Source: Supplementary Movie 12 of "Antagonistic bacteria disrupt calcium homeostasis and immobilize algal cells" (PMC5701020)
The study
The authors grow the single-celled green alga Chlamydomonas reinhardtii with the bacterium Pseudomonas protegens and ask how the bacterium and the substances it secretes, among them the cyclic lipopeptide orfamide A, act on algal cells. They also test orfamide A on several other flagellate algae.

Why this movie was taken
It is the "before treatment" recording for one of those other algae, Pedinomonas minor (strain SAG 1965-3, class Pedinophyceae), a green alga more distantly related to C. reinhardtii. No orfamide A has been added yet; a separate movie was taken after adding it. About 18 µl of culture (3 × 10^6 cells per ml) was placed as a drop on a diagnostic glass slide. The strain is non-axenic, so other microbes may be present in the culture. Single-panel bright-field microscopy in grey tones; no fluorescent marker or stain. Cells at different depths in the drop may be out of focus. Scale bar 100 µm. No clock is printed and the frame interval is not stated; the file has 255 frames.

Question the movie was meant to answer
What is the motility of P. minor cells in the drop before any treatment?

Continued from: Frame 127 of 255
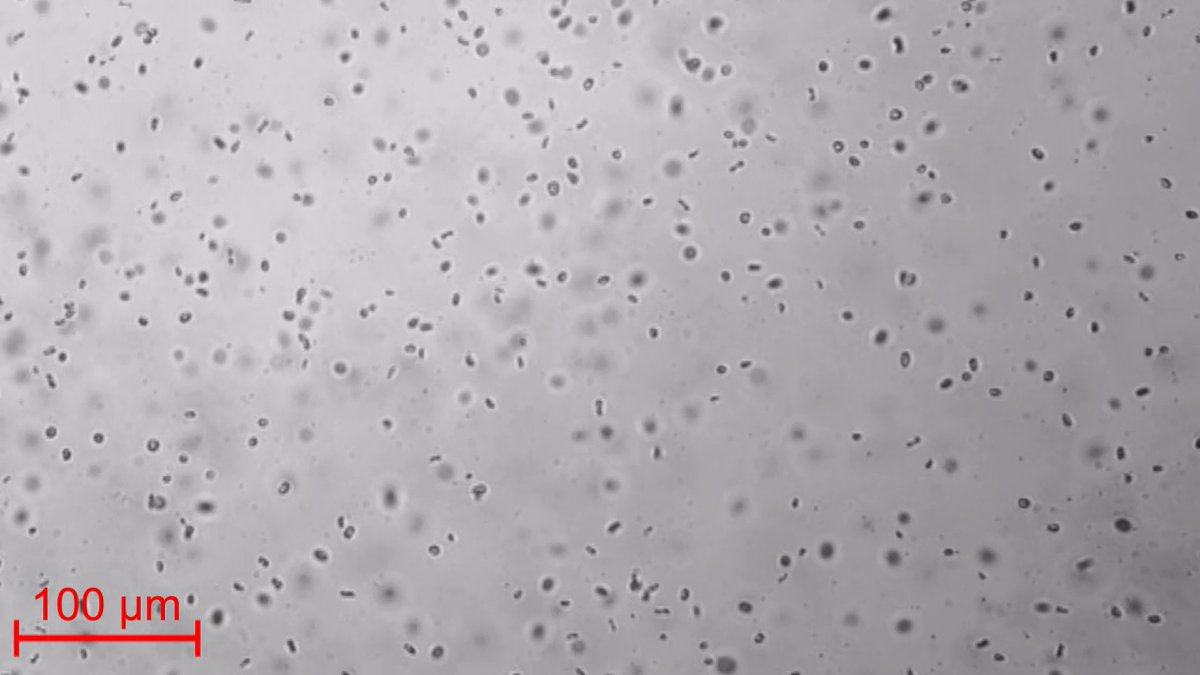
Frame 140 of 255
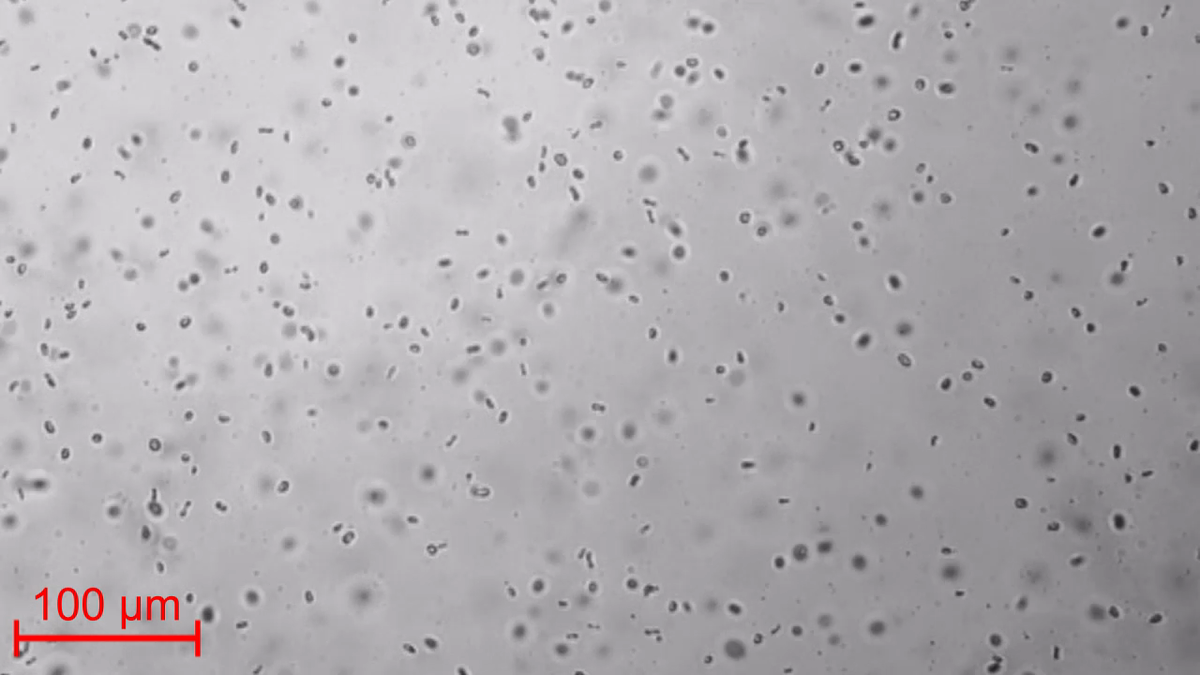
Untreated cells keep swimming against the local flow, one at a steady pace and another that slows. In the upper left part of the field, one dark cell slips past a narrow, stationary neighbour and covers about 40 µm in small, fairly even steps, consistent with a regular flagellar beat. A faster cell follows a roughly parallel course, covering about 65 µm between frames 131 and 138. It blurs and looks rounder, then apparently lingers as an oval body in sharper focus. A weaker beat, or swimming partly up or down, would explain the slowing. Nearby blurred cells drift the opposite way sideways by only about 5 µm, so both routes need propulsion.

Close by, a two-lobed body turns in place in one sense through more than a quarter turn. This again fits a tethered body under steady torque, although flow and bacterial identity remain possible. The oval cell and three-lobed cluster noted earlier still hold position, so the mixed baseline persists.

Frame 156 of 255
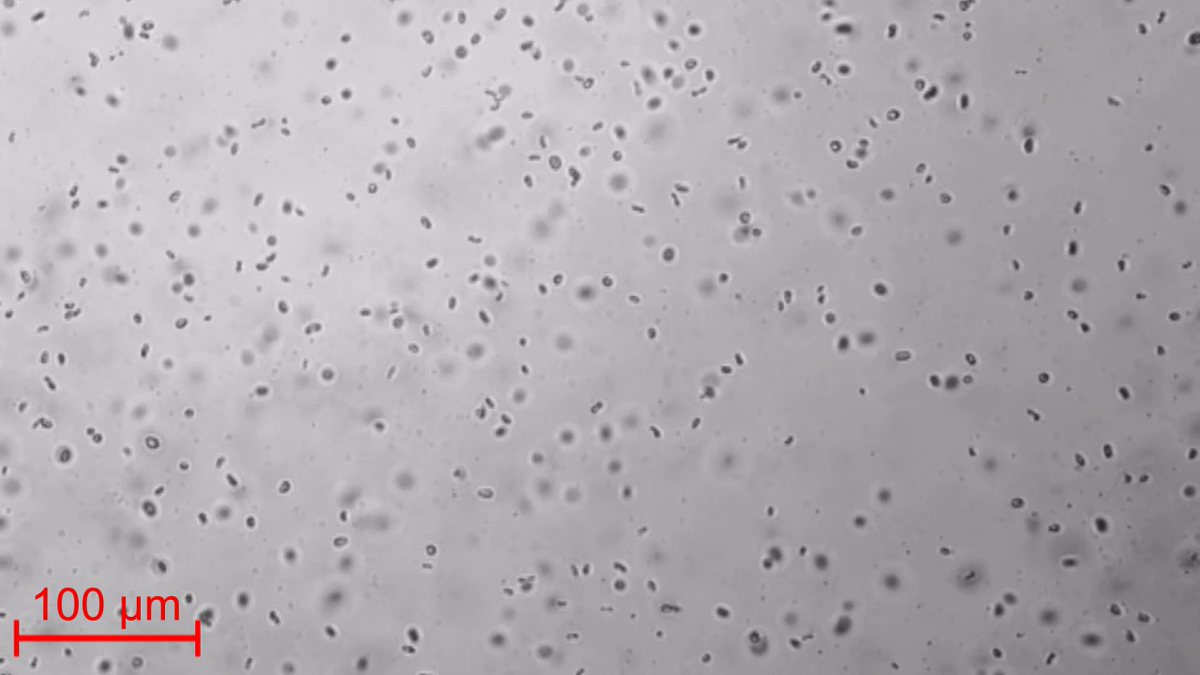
Untreated *P. minor* can switch between resting and travelling, since in the left part of the field one settled cell leaves while another swimmer halts. The departing cell holds still beside a two-lobed body until about frame 148, then moves about 18 µm away by the current frame. Blurred neighbours shift the opposite way sideways by only a few micrometres, so resumed flagellar beating or release from the glass while beating best explains the departure; a nudge from the turning neighbour is also possible.

Above and to the left, a swimmer covers about 35 µm at fairly even speed, reaches a stationary round cell around frame 151 and remains beside it. Weakened beating or brief adhesion could hold it there. A third, oval cell moves steadily for about 25 µm, largely across the drift.

The two-lobed body turns, then partly swings back, while shifting only about 10 µm, suggesting variable torque or loose attachment. Other resting cells, including the three-lobed cluster, stay put, so immobility is sometimes temporary within a mixed baseline.

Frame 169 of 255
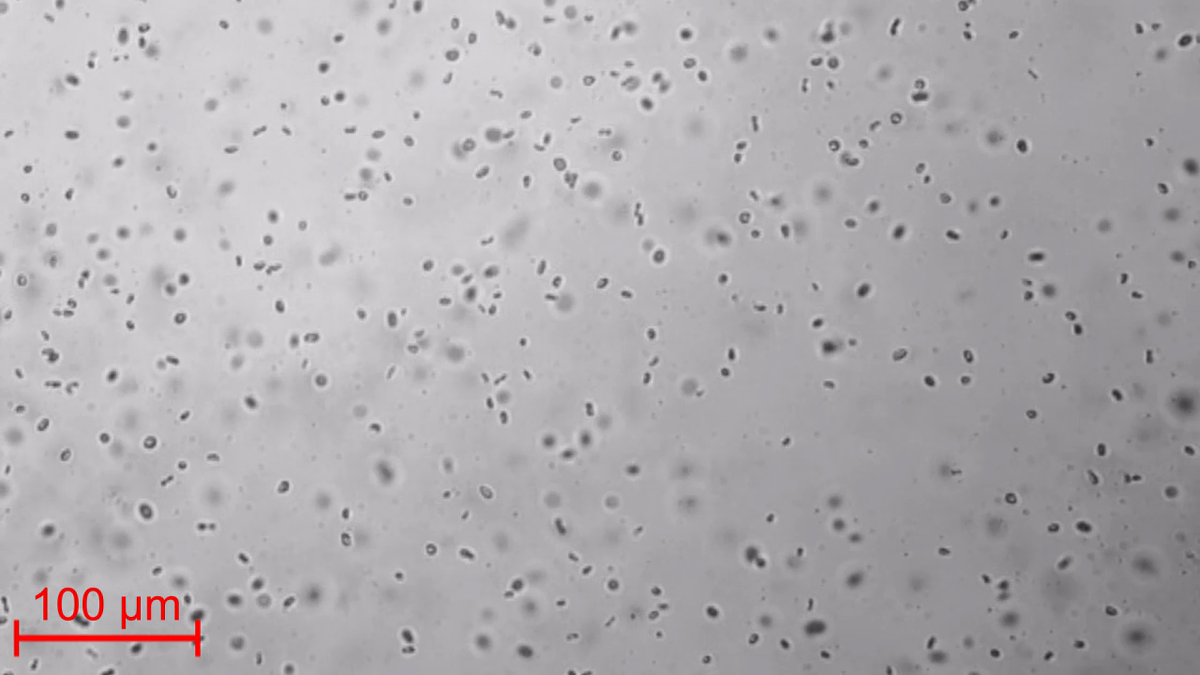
Untreated *P. minor* still swim in three dimensions. In the right half of the field, a blurred cell slips out from between resting cells and covers about 28 µm by frame 158. It probably reaches about 55 µm by frame 160, growing fainter before it is lost. A blurred neighbour drifts only about 4 µm in that time, so flagellar propulsion carried it, and it most likely swam out of focus rather than stopped.

The cells left behind hold position, though one swings from upright to sideways and partly back, as expected of a loosely held cell.

Farther right, a cell changes heading: it advances about 10 µm, nearly stalls while turning from upright to sideways, then speeds up along its new axis. Because that course is close to the drift (about 16 µm over the whole interval), only the late acceleration suggests a renewed beat.

Nearby, a narrow two-lobed body becomes compact without travelling, probably by tipping end-on. The mixed baseline persists.

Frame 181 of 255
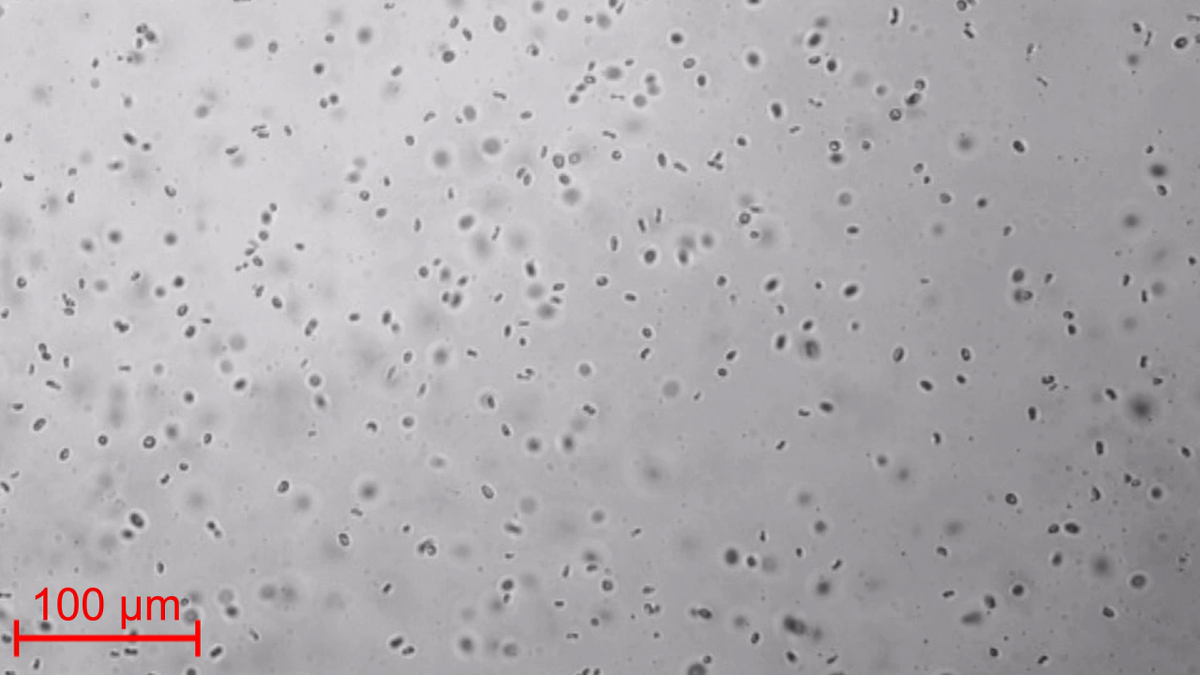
Untreated *P. minor* are still propelling themselves against the flow, and two cells in the left part of the field do so at very different speeds. A dark oval cell covers about 65 µm by frame 175 on a nearly straight path, in even steps that fit a regular flagellar beat. It passes close to a resting cell and then a loose pair without stopping, and all three neighbours stay put. It then appears to travel only about half as fast up to frame 177, before its identity is lost near a small group. A weaker beat or a turn in depth could explain the slowing.

Below its route, a narrow body leaves a row and advances steadily for about 30 µm, while a two-lobed member stays behind. Nearby blurred cells drift the opposite way sideways by roughly 5 to 20 µm, so the departure needs propulsion. This body could be an alga seen edge-on or a motile bacterium. Most focused neighbours hold position, so the mixed baseline persists.

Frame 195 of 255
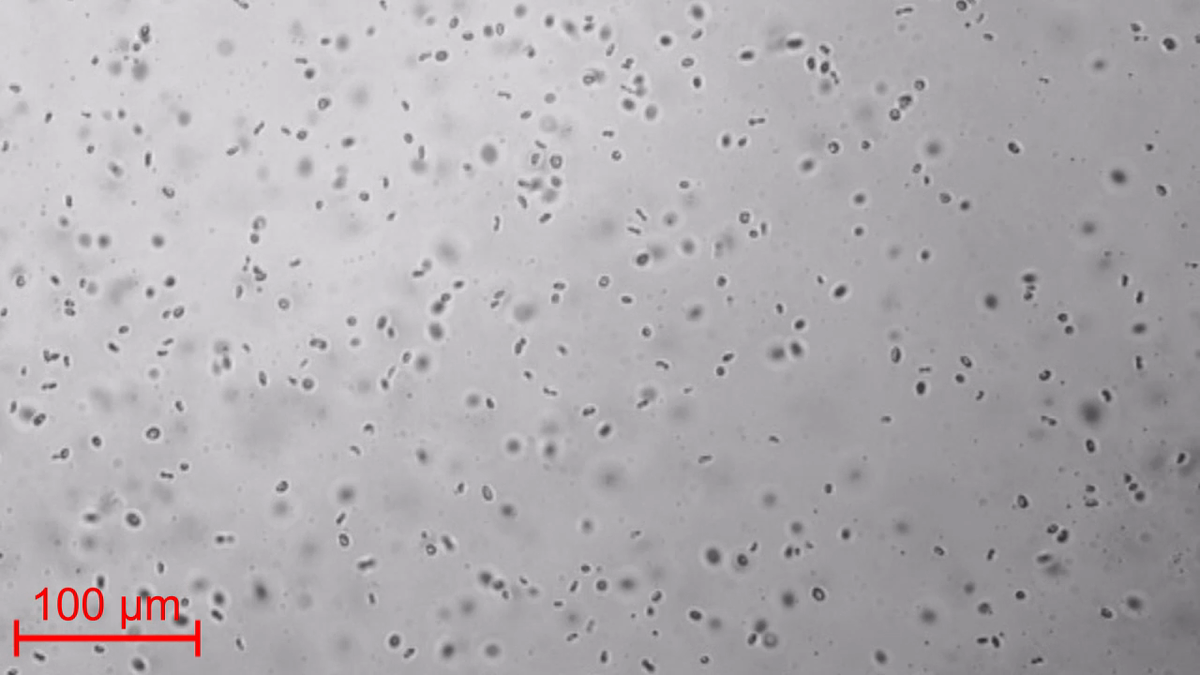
Untreated *P. minor* are still swimming with and across the flow, though most of the cells followed here travel modestly. In the upper left part of the field, a narrow cell advances about 30 µm between frames 190 and 195, in even steps and against the drift, as a regular flagellar beat would produce. Lower down, a small narrow body moves about 35 µm by frame 190, mainly across the drift. It could be an alga seen edge-on or a bacterium.

Near that route, a dark cell barely moves until about frame 186, then crosses the drift for roughly 15 µm and blurs beside an out-of-focus neighbour. Renewed beating with a change in depth is plausible.

Flow is uneven: blurred cells shift about 7 µm on the left but 20 to 28 µm on the right, so the same displacement is weaker evidence for swimming on the right. A two-lobed body turns once by frame 186 and then keeps that orientation, suggesting a brief torque or nudge rather than continuous beating. Several oval cells remain settled.

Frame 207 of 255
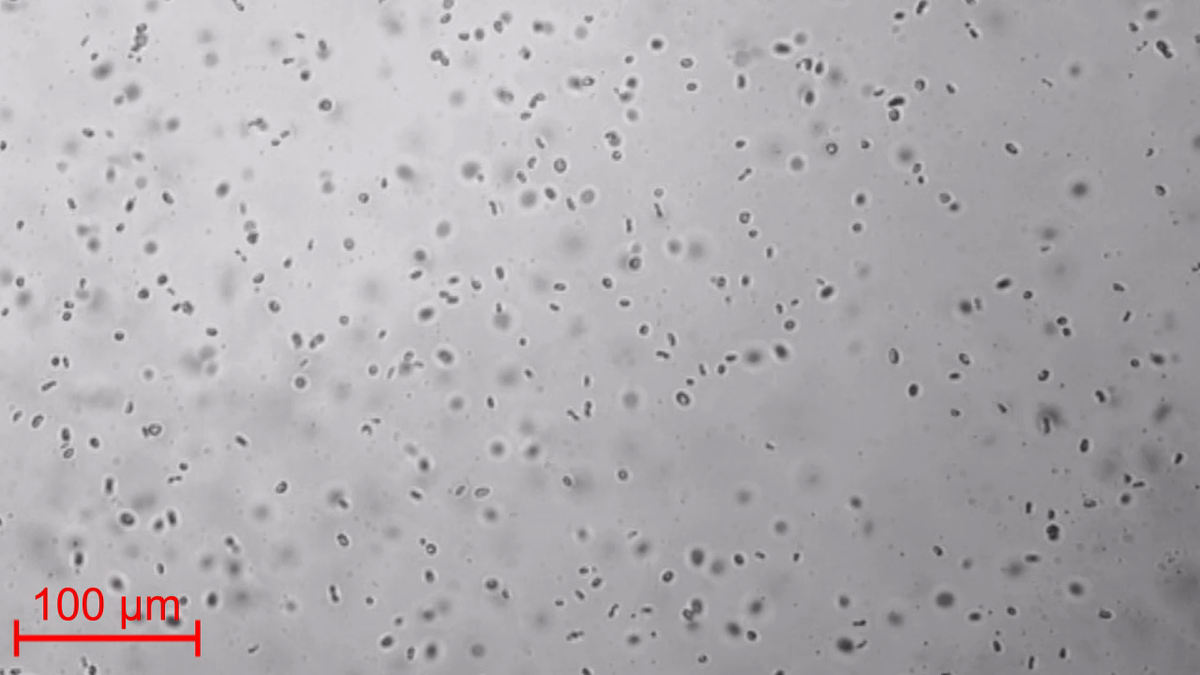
Untreated *P. minor* are still swimming, and the most persistent swimmer here crosses the middle of the field. A large oval, pale-centred cell, about 9 by 6.5 µm, starts in the lower right-centre and covers about 125 µm on a nearly straight path, in sharp focus, passing several resting cells without pausing. Nearby drift is mainly sideways and much smaller, so a steadily beating flagellum supplies most of this travel, and its size and oval outline suggest an alga rather than a bacterium.

In the upper left part of the field, another cell goes from lingering to sustained travel. It barely moves beside its neighbours until frame 197, then covers about 50 µm on a nearly straight path that bends only at the start. Nearby blurred cells drift only about 6 µm and two resting cells hold position, so renewed flagellar beating, or release from the glass while already beating, best explains the departure.

Below it, a narrow body probably travels about 45 µm from frame 201, against the sideways drift; it could be an edge-on alga or a bacterium. Near the departure point, another narrow body turns progressively in place through roughly a quarter turn, again suggesting tethering under torque. Drift on the right still reaches about 20 µm, and the mixed baseline persists.

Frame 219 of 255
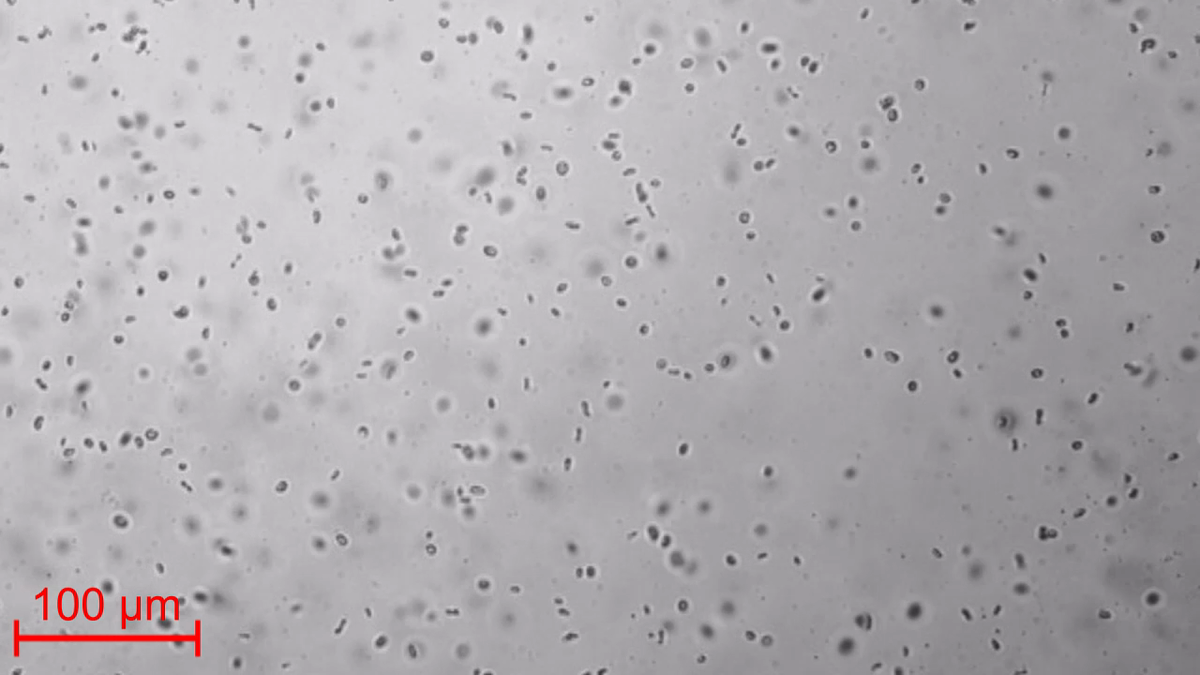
Untreated *P. minor* still swim, and the large oval, pale-centred swimmer keeps its pace. It covers about 135 µm more from the centre toward the upper left, on a gently bending path, and passes close to several cells without stopping. Its heading stays stable across the whole interval, which a regular flagellar beat would produce.

In the upper left part of the field, another cell crosses about 30 µm by frame 213 in fairly even steps, mostly under its own power, because nearby blurred cells shift only about 5 µm in that time. A blurred body, probably the same cell, then advances more slowly. A weaker beat or a course tilted in depth could explain this.

Toward the upper right, a narrow body is circling in tight loops close to where one circled near the start of the recording; it may be the same one, still swimming yet going nowhere. Close to the slowing swimmer, two narrow, two-lobed bodies turn in place, each in one sense through roughly a quarter turn or more, which fits tethering under steady torque, although either could be a dividing alga or a bacterial pair.

Lower left, two cells come to lie beside a settled round cell, making a loose row; chance encounter or brief adhesion would suffice. Many focused cells hold position.

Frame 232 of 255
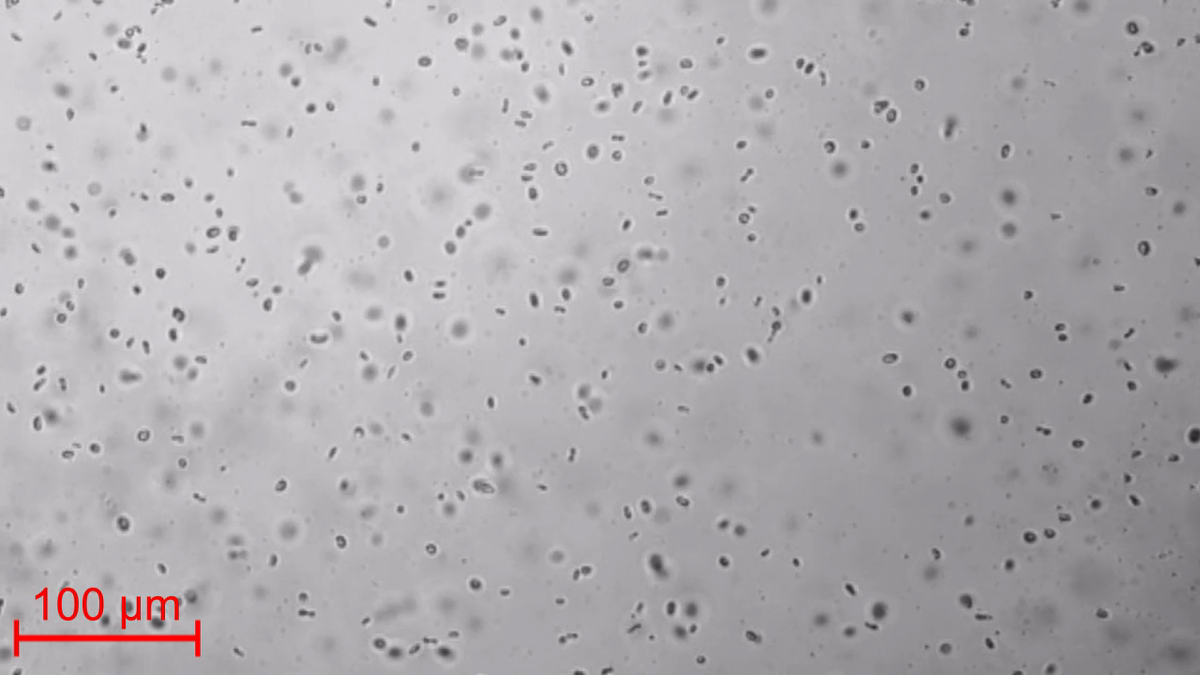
Untreated *P. minor* continue to combine sustained propulsion with brief encounters. The large oval, pale-centred cell swims about 150 µm during this interval along a nearly straight path into the upper left part of the field, and by frame 232 it passes a group of settled cells without halting. It travels with the drift, but blurred cells beside its route shift only about 5 to 10 µm, so a beating flagellum supplies nearly all the movement. Its outline stays broad and pale-centred, so this cell gives no clear sign of rolling. Over three intervals it has now run about 400 µm without a visible stop.

The loose row at lower left has already broken up: by frame 223 the two newcomers no longer lie beside the settled round cell, which holds position. This favours a chance encounter or weak contact over lasting adhesion.

Above the swimmer's route, a two-lobed body keeps turning in one sense for roughly half a turn while shifting only a few micrometres. Sustained torque on a tethered body remains plausible, though its identity is uncertain. Many nearby cells stay settled.

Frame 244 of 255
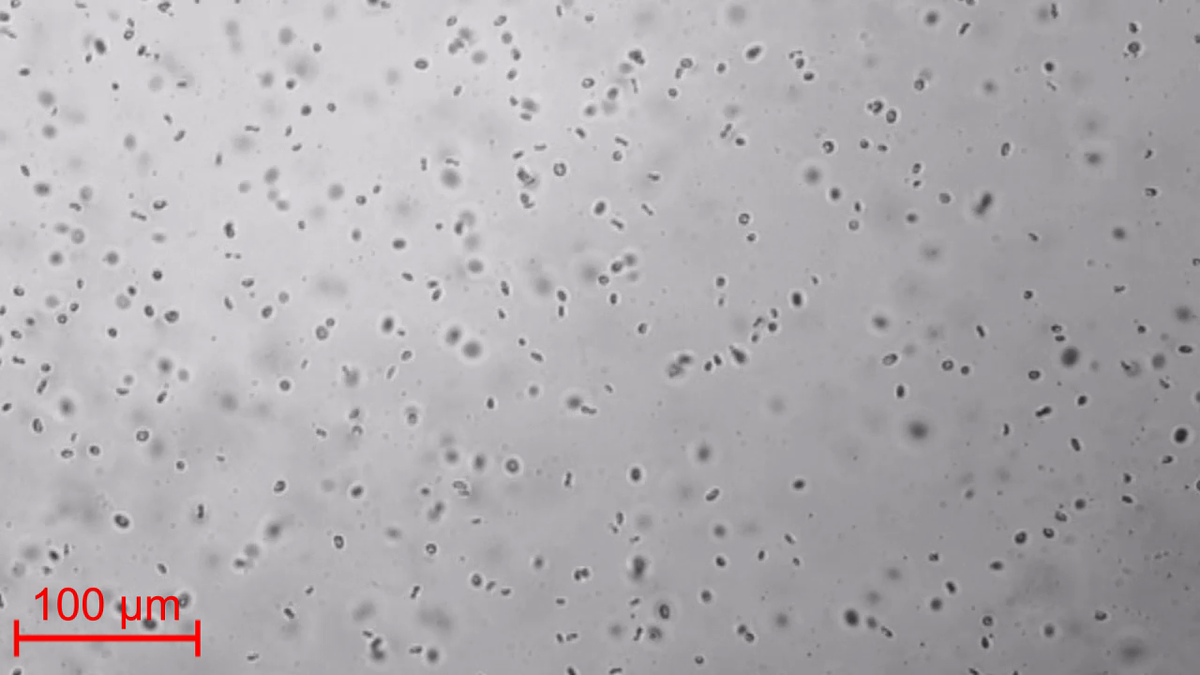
Untreated *P. minor* are still swimming persistently near the end of the recording. The large oval cell that reached the group of settled cells carries straight on through it at its earlier pace, covering about 118 µm by frame 243 on a gently bending path and nearing the left edge of the field. It made no pause at the group, so neighbours did not stop it. Another swimmer enters from the top and covers about 115 µm down the left half of the field. In the same area, a blurred cell travels about 65 µm, sharpens into focus and slows over the last few frames, through a weaker beat or a course tilted in depth. All three go partly with the drift, but blurred cells on the left shift only about 6 to 13 µm, so propulsion supplies most of each route.

Nearby, a narrow, curved cell becomes broad and rounded without leaving its place, which supports the flattened-cell reading. Lower down, a two-lobed body swings back and forth, suggesting variable torque. Other cells stay settled, and drift on the right reaches about 20 µm.

